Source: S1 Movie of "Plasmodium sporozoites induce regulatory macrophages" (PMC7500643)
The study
The authors expose human antigen-presenting cells (dendritic cells and macrophages grown from blood monocytes, and cells from skin explants) to malaria sporozoites, the stage injected by mosquitoes, and examine how the cells respond.

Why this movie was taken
It is live confocal imaging of unpolarised (M0) monocyte-derived macrophages on poly-D-lysine-coated glass, with sporozoites added at about one per cell and imaging started directly. The sporozoites were pre-incubated with an antibody against their surface circumsporozoite protein (opsonized). The caption says they are Plasmodium falciparum; the methods say P. berghei or P. falciparum were filmed this way. Single panel, 40x objective: grey is transmitted light, blue is Hoechst (nuclei), red is mCherry expressed by the sporozoites; weak red in the macrophages may be autofluorescence. Kept at 37°C, 5% CO2. The stated imaging duration is 1 hour; no clock is printed and the frame interval is not given. Scale bar 50 µm.

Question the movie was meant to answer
How do the macrophages and the sporozoites behave when they are together, and does either one act on the other?

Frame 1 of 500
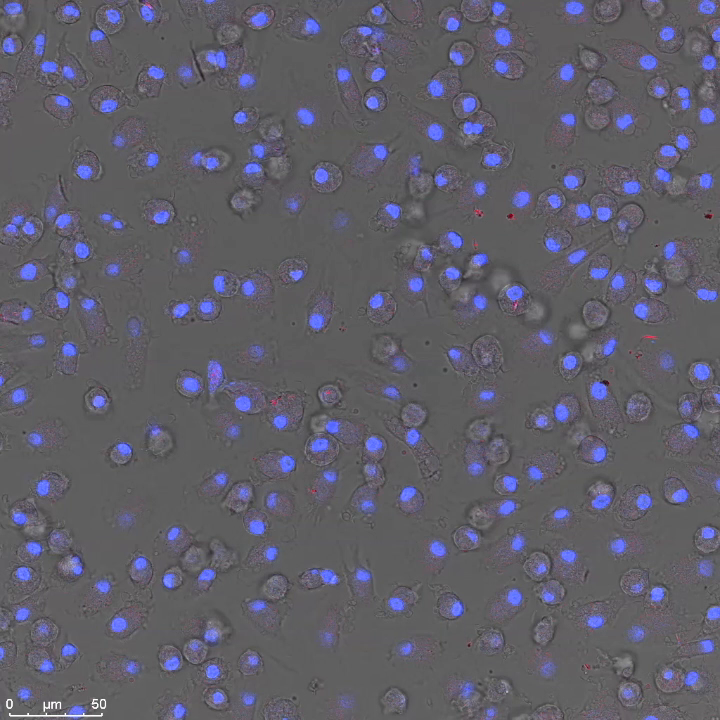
Human monocyte-derived macrophages are meeting malaria sporozoites here, and each partner can act on the other. Macrophages crawl with actin-driven protrusions and engulf particles. Antibody on the circumsporozoite protein should give their Fc receptors a handle on the parasite. Sporozoites glide using an actin-myosin motor coupled to surface adhesins, and in other work they wound and cross host cells or enter them inside a vacuole; anti-circumsporozoite antibodies can also hamper gliding. The movie therefore tests whether macrophages capture parasites, parasites strike macrophages, or both.

At the start, the macrophages form a dense but unjoined population. Many are still rounded, about 15–20 µm across, while others are spread or elongated with ruffled edges and thin processes, so adhesion is uneven. Their faint, granular mCherry-channel signal is probably autofluorescence.

Sporozoites are sparse in this focal plane: a few slender mCherry-bright slivers, roughly 10 µm long, lie between cells. One bright streak overlaps a rounded macrophage just beside its nucleus, so contact may already have begun, but one plane cannot separate attachment from uptake or invasion. Irregular dark clumps with mCherry signal are probably mosquito gland debris or dead parasites. Motility cannot yet be judged.

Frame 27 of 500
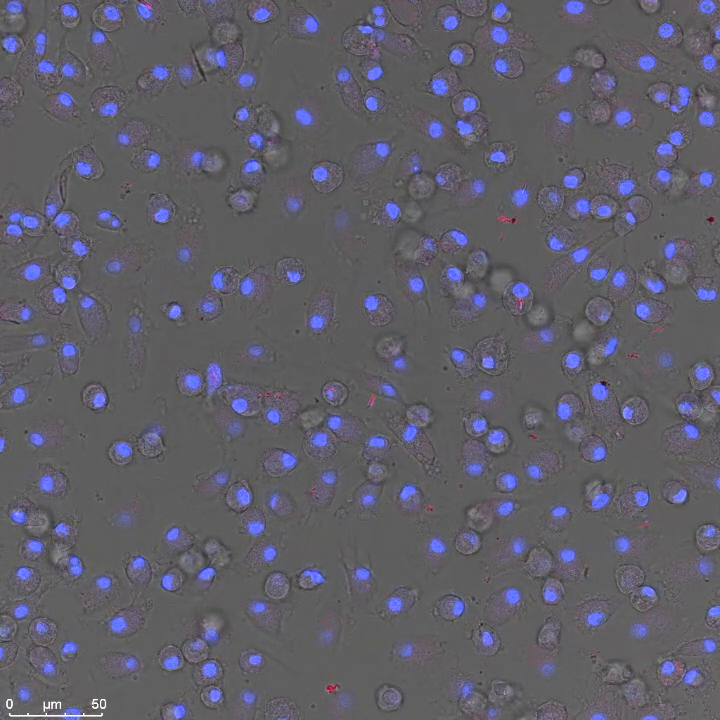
The sporozoites are mostly still arriving, and those that have landed hold their place more than they travel. Several slender mCherry-bright parasites have come into the macrophages' plane, including one that appears partway through beside a spread macrophage and then stays there, probably because sedimentation is bringing them down onto the adhesive glass. Another, lying free between cells, drops out of view, returns and changes orientation within a few micrometres, which suits a parasite attached at one end and waving. Passive wobble is also possible, and no sporozoite clearly makes a long glide. The bound antibody may be limiting adhesin turnover, but this movie alone cannot show that.

The streak beside the nucleus of the rounded macrophage stays with that cell throughout, so stable association is now likelier than chance overlap; uptake or invasion remains unresolved. The macrophages ruffle and reshape slightly, mostly in place, with no clear pursuit of nearby parasites yet.

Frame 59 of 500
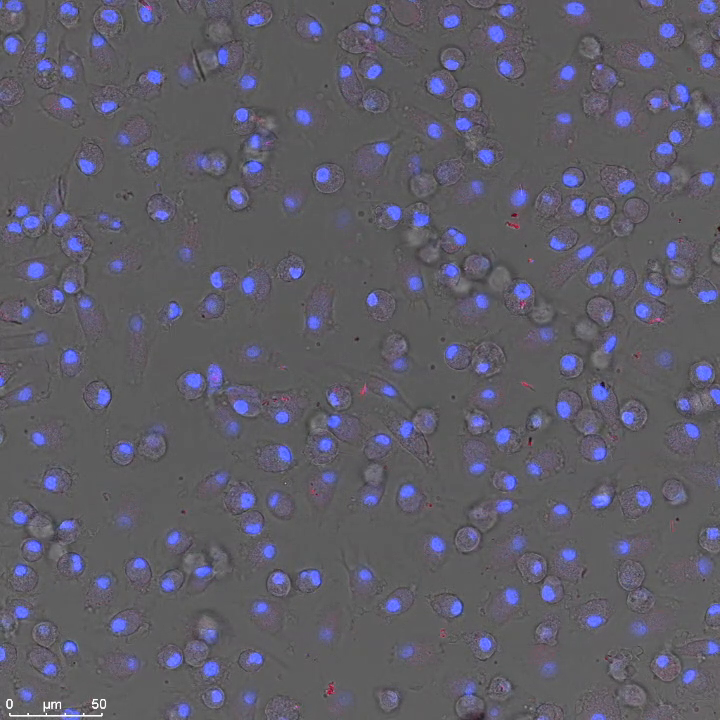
A macrophage has probably captured a sporozoite. A flat parasite drifts to an oval macrophage's ruffled edge, and by about frame 36 the ruffles fold around it. From about frame 44 the streak lies just inside the cell's outline and stays there. Actin-rich ruffles that catch an antibody-coated parasite through Fc receptors would do this. One plane still cannot separate a parasite inside from one pressed on the cell.

The free parasite between a rounded and an elongated macrophage keeps its place while its body turns repeatedly, from upright to almost flat along the glass and back. Its centre wanders no more than about 5 µm, so one part of it is probably tethered to glass or cell. Its motor could be swinging the rest, but a tethered, motionless rod would also be turned by thermal motion, so these swings do not show that it is alive. Antibody crosslinking of circumsporozoite protein, or the sticky coating, could prevent release.

Other macrophages mainly reshape in place. The streak beside the nucleus of the large rounded macrophage remains with that cell, now looking shorter, through either tilting or repositioning.

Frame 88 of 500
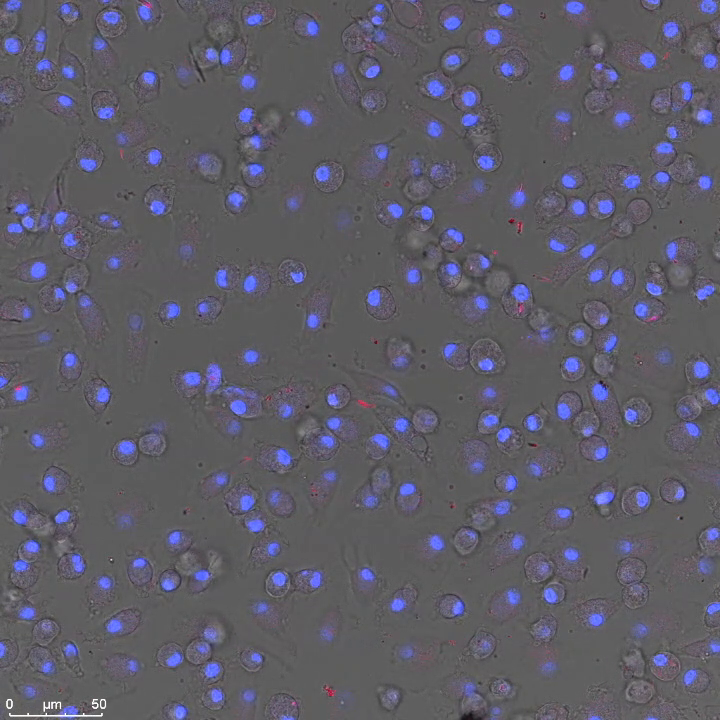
Sporozoites shift position as well as turn, so not all of them are tethered. One free parasite lies flat, then turns as it moves roughly 15 µm to beside a small rounded macrophage, looks short, and disappears from the plane. Its path does not follow its long axis, so passive drift, or release and reattachment, fits better than smooth gliding. Its disappearance is not evidence of uptake.

A second parasite, first seen nearly end-on, drops flat and stays at the tip of an elongated macrophage, probably adhering along more of its length to the glass or the cell.

The parasite caught by the oval macrophage stays as a streak along the inner side of that cell's margin, and the large rounded macrophage keeps its own. Fc receptor binding or completed uptake could hold them there. No further engulfment step is visible in either cell, so inside and outside remain unresolved. Neighbouring macrophages still reshape without clear pursuit.

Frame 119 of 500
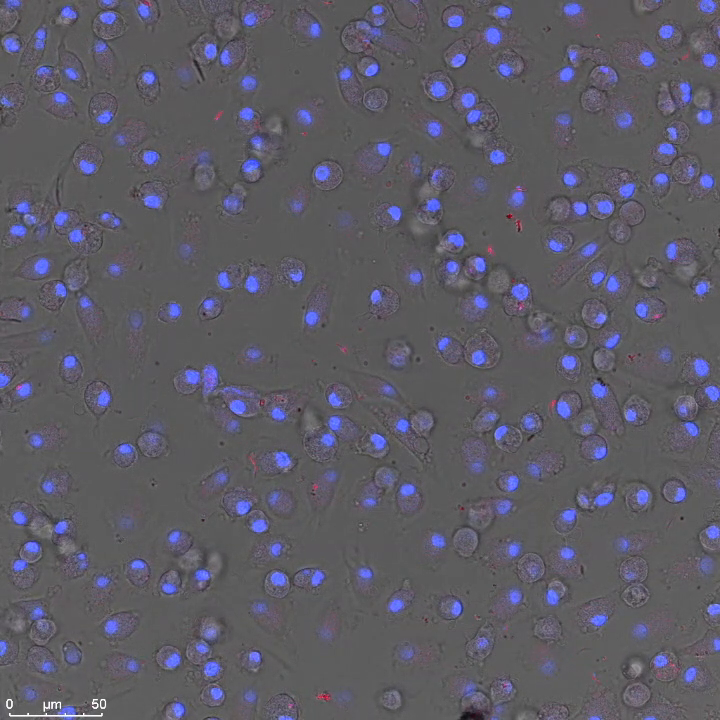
Contacts with macrophages are proving unequal: some sporozoites stay with a cell, while others touch down and leave. The parasite at the tip of the elongated macrophage first shortens, then leaves; a similar streak, probably the same parasite, appears at the edge of the neighbouring rounded macrophage roughly 10–15 µm away, then is lost from view. My suggestion that it was settling along its length therefore no longer holds. Weak adhesion with release, or drift between planes, would explain this.

Another parasite turns beside a small rounded macrophage, then reaches the margin of the next cell. The macrophage extends no visible cup around it. The parasite's motor or thermal motion could turn it, and the images do not tell which. A third settles on the edge of a flat, spread macrophage, beside the mCherry-positive clump, and stays.

The signals in the two long-associated macrophages persist but look more compact, the oval cell's streak now clearly shorter within its outline. Tilting or coiling during uptake could both produce this, so internalization remains unproven. Neither cell shows obvious damage, and neighbouring macrophages show no clear chase.

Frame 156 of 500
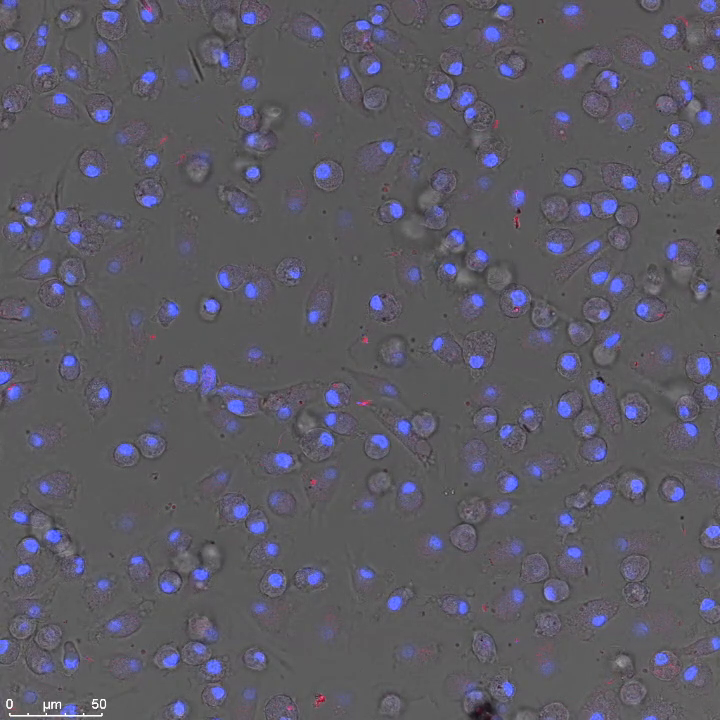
Sporozoites keep testing the macrophages with short-lived contacts, and most are not held. The parasite that lay against a rounded macrophage's margin at frame 119 leaves that margin within the first third of the interval, and the cell shows no clear mCherry inside afterwards, so this looks like detachment rather than uptake. Another brushes the edge of a rounded cell in the clustered group, reappears nearby, then is lost from the plane.

Between a rounded and an elongated macrophage, the parasite seen earlier still turns from compact spot to a flat rod about 10 µm long and back, around nearly the same place. It remains tethered, though motor-driven waving cannot be told from passive swinging. The rounded neighbour carries a small mCherry spot of its own beside its nucleus, possibly an earlier capture.

The large rounded macrophage still carries its signal, now a compact spot within its outline, and the oval one keeps a shortened, dimmer streak. Their persistence while other contacts end favours firm capture, perhaps through Fc receptors, but internalization remains unproven. Macrophages reshape locally, without clear pursuit.

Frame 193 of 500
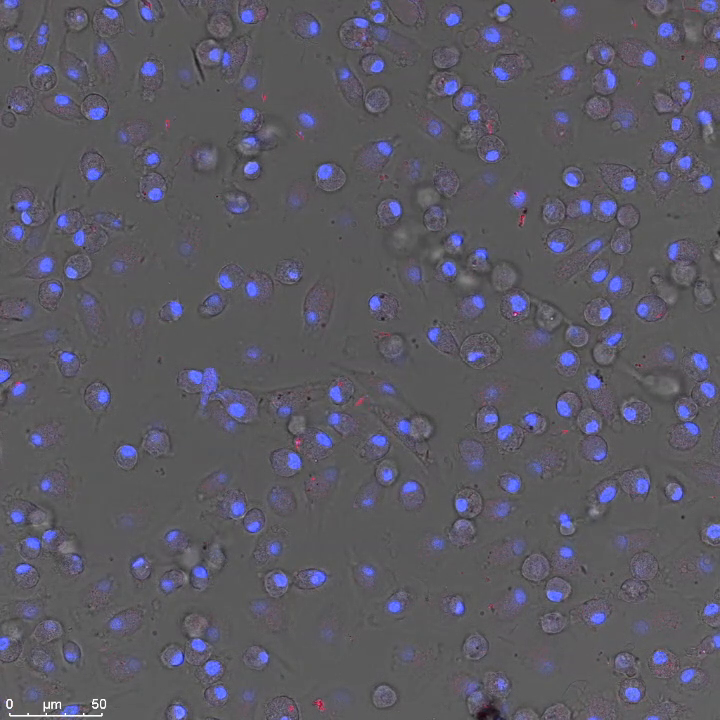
A macrophage appears to be taking a sporozoite in. The parasite comes into view from about frame 163 a few micrometres outside a rounded macrophage, alternates between streak and spot, and touches the margin at about frame 178. From about frame 183 the cell's smooth edge there turns thin and ruffled and spreads past it, and by frame 193 the bright, compact signal lies at or just inside the outline. If the movie spans an hour, this takes about two minutes. Fc receptor signalling that drives actin-rich membrane over the opsonized parasite fits best, because it is the cell's edge that moves. No discrete cup is resolved, and membrane spreading over or under a parasite stuck to the glass would look similar.

The parasite between the rounded and elongated macrophages still turns almost in place. A second free parasite also reorients, ending beside an out-of-focus rounded macrophage after little net travel. Both remain uncaptured, so proximity alone does not trigger uptake.

The large rounded macrophage keeps its compact mCherry spot near the nucleus. Elsewhere, a ruffled macrophage rounds up with no parasite visible on it, so such reshaping need not be a response to contact.

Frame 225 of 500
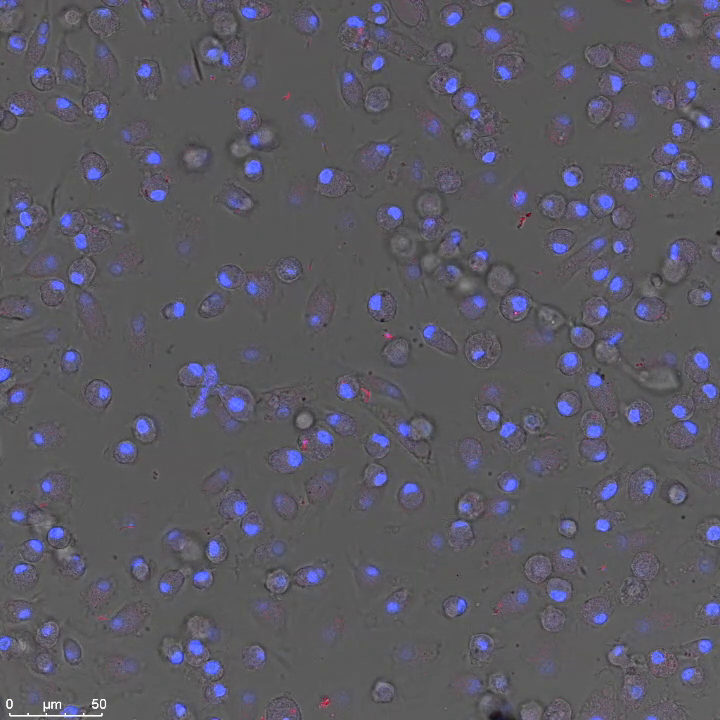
The macrophage that spread over a sporozoite now carries it inward, and a second macrophage begins the same. The first parasite moves several micrometres in from the margin until clear cytoplasm lies on both sides of it, which supports uptake over simple edge contact. One plane still cannot exclude a parasite lying above or below the cell, or one entering by its own motor.

The long-tethered parasite between the rounded and elongated macrophages meets the rounded cell's margin from about frame 213. By about frame 221 it lies curved against folded, ruffled membrane on that side. After many frames of turning nearby without response, contact itself seems to be what starts the cell's reaction. The parasite beside the out-of-focus macrophage swings between flat and upright and finishes against that cell's edge. Another leaves the plane without visible uptake.

A Hoechst-positive body that looked like a loose, swollen nucleus stretches to about 30 µm, roughly twice its length, becoming a strand by about frame 217. It is probably chromatin released from a dead cell and pulled out by flow or by neighbouring cells. No sporozoite is seen on it.

The large rounded macrophage keeps its compact spot.

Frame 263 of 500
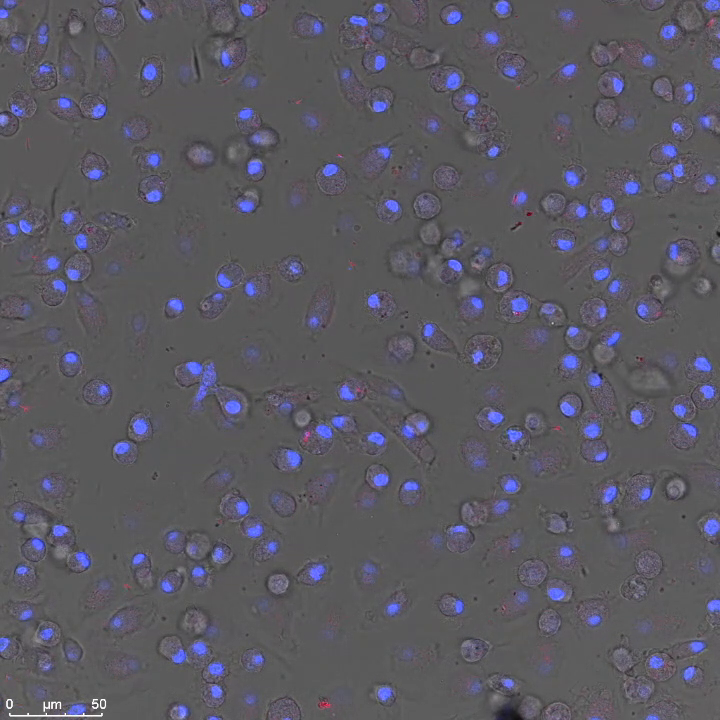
A macrophage encloses the sporozoite that had long been tethered beside it. The ruffles meeting the parasite close over it, and by about frames 234–242 it is a shortened streak inside the rounded cell's outline, next to the nucleus. From about frame 250 the streak breaks into fainter pieces, with only a small signal left by frame 263. Rapid loss of parasite integrity would explain this; a tilt or focus change is also possible, because mCherry elsewhere in the cell dims as well. Bleaching alone is unlikely, since another captured parasite stays bright.

That other parasite, in the clustered macrophage, keeps its full signal well inside the outline.

Sporozoites not in contact keep moving near macrophages without being caught. One beside a ruffled macrophage appears as a spot, drops flat, fades, then turns upright and flat again, all within about 10 µm. Macrophages within about a cell diameter do not visibly reach for it, which again argues against strong pursuit. The parasite beside the out-of-focus macrophage disappears from that edge midway, leaving no clear mCherry in the cell. Some raised, rounded macrophages also come into focus with visible nuclei, probably as they settle or reshape on the glass.

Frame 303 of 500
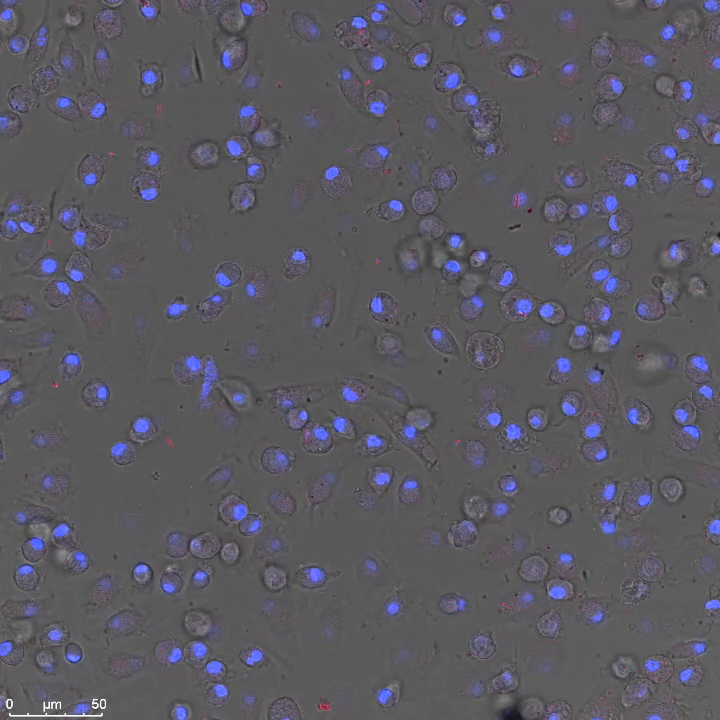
Sporozoite signal is being lost in some macrophages that caught a parasite and kept in others. In the rounded cell that enclosed its neighbour, the fragmented streak is gone by about frame 274, leaving only faint granules and a small spot beside the nucleus. In the oval macrophage, the once-bright streak is now little more than granular signal toward the pole opposite its nucleus. Digestion or loss of parasite integrity fits both. The oval cell's nucleus also fades, so a shift out of the plane contributes there.

The clustered macrophage keeps its signal until about frame 300, when it falls to less than half within a few frames. So abrupt a drop suggests movement of parasite or cell out of the plane more than digestion. The large rounded macrophage retains a thin streak along its nucleus.

Free sporozoites keep making brief, weak contacts. One near the ruffled macrophage turns without travelling, then is lost from the plane. Another touches the tip of the elongated macrophage and a third lies beside a rounded macrophage; both leave with no clear mCherry left in either cell. Antibody coating therefore does not guarantee Fc receptor capture. Neighbouring macrophages round and ruffle locally, without clear pursuit or obvious injury.

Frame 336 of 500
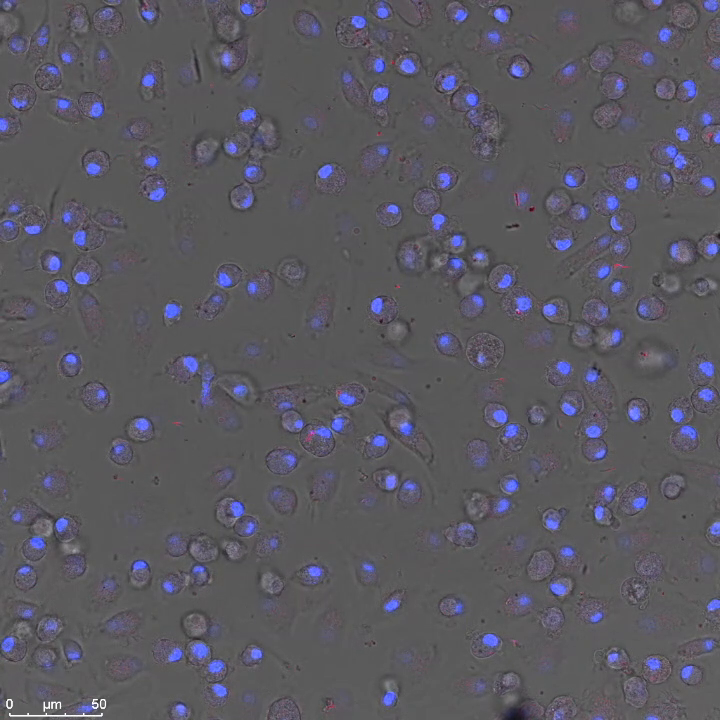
The clustered macrophage has kept its parasite after all. Its mCherry recovers within about ten frames and stays bright beside the nucleus to the end, so its dimness at frame 303 was probably a focus change, and escape or digestion is no longer needed to explain it. The smaller rounded macrophage near it, which enclosed a parasite earlier, again shows a clear mCherry spot beside its nucleus late on, probably the spot it already carried. The large rounded macrophage keeps its signal, now compact.

Free sporozoites are carried rather than gliding. One covers about 20 µm while alternating between spot and streak, and others shift 10–20 µm in a similar overall direction. Their steps are short and erratic and show no sustained run along the body axis. Slow flow in the dish plus thermal motion would do this. Gliding sporozoites in other work advance on curved paths at high speed (PMC8557484), and nothing here does. In other work, one antibody against circumsporozoite protein left most sporozoites floating and another fixed them in place (PMC9561690), so the antibody is a possible cause, without a control here. The macrophages they pass show no visible reach.

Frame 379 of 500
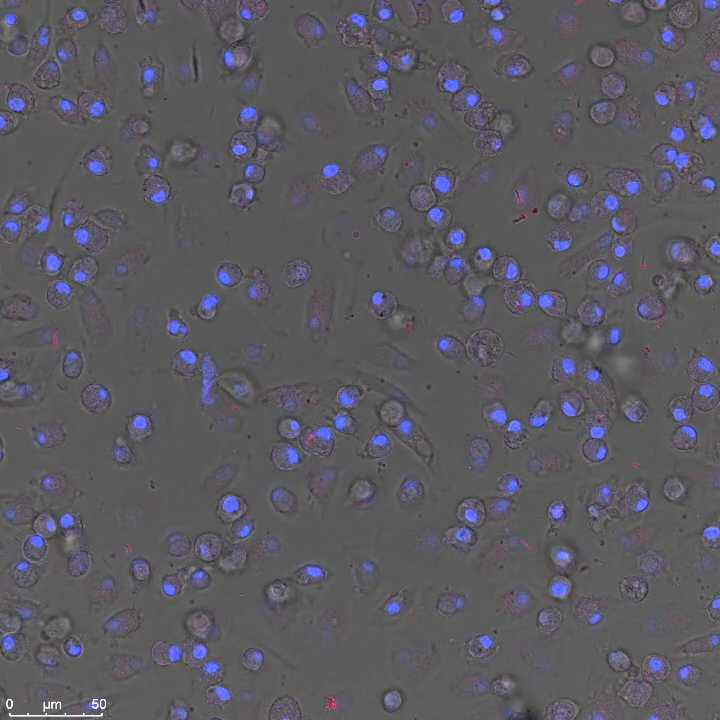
Macrophages hold on to the sporozoites they have already secured, while new contacts still mostly fail. The clustered macrophage keeps its mCherry close to the nucleus, and the large rounded one keeps its streak, whereas free parasites nearby come and go. This contrast favours firm retention, probably through Fc receptors or uptake, although one plane still cannot prove either cell has engulfed its parasite. The small rounded cell's spot fades from the plane around frame 360; a change of focus is as likely as loss. Another rounded macrophage, next to an elongated one, shows a bright mCherry signal beside a dark, vacuole-like body inside its outline, which would suit a phagosome.

One sporozoite stays against a small macrophage for about half the interval, changing between flat and upright, then fades; a parasite, possibly the same one, lies roughly 13 µm away at the end. Another overlies an elongated macrophage late on and is gone soon after. Both suggest weak adhesion and release, though drift out of the plane is possible. The macrophages ruffle and shift locally but do not visibly pursue either parasite.

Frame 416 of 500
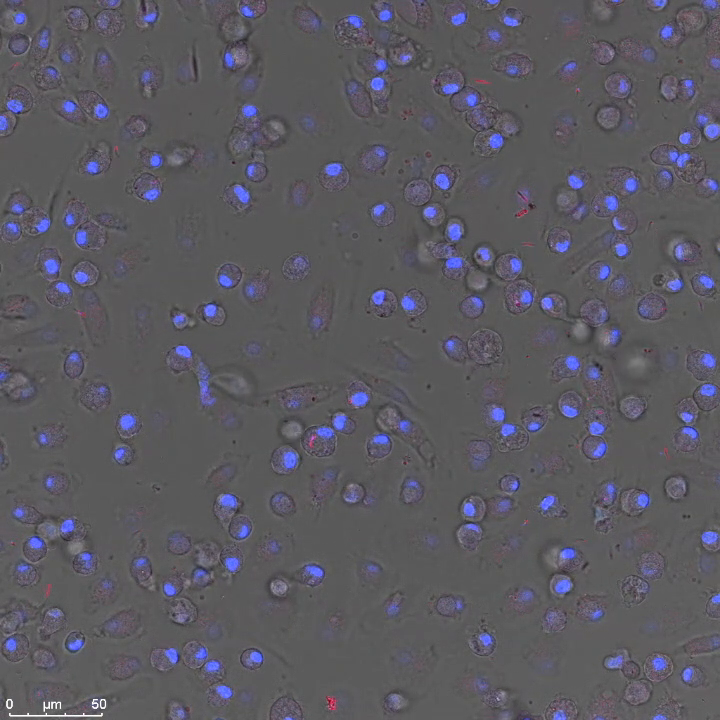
Contact with a macrophage still does not commit a sporozoite to capture, even when it lasts. One parasite stays beside a raised, out-of-focus macrophage for roughly the first two-thirds of the interval, changing its outline but barely travelling, as a parasite anchored at one end would. The macrophage next to it then comes into focus with its nucleus visible, probably by settling onto the glass, and soon afterwards the parasite is gone. That cell shows no clear mCherry inside, so release or displacement is likelier than uptake, although the parasite could lie outside the plane.

The large rounded macrophage keeps its mCherry beside the nucleus, still somewhat streak-like, and the clustered macrophage holds its parasite at full brightness. Neither shows obvious injury or loss of parasite signal that would demonstrate killing. The small rounded macrophage's spot beside its nucleus is back from about frame 386. By the end, a rounded macrophage near the large one has mCherry overlapping its nucleus, a possible new contact that needs to persist before it counts as capture. Elsewhere, free sporozoites keep appearing and disappearing without visible macrophage pursuit.

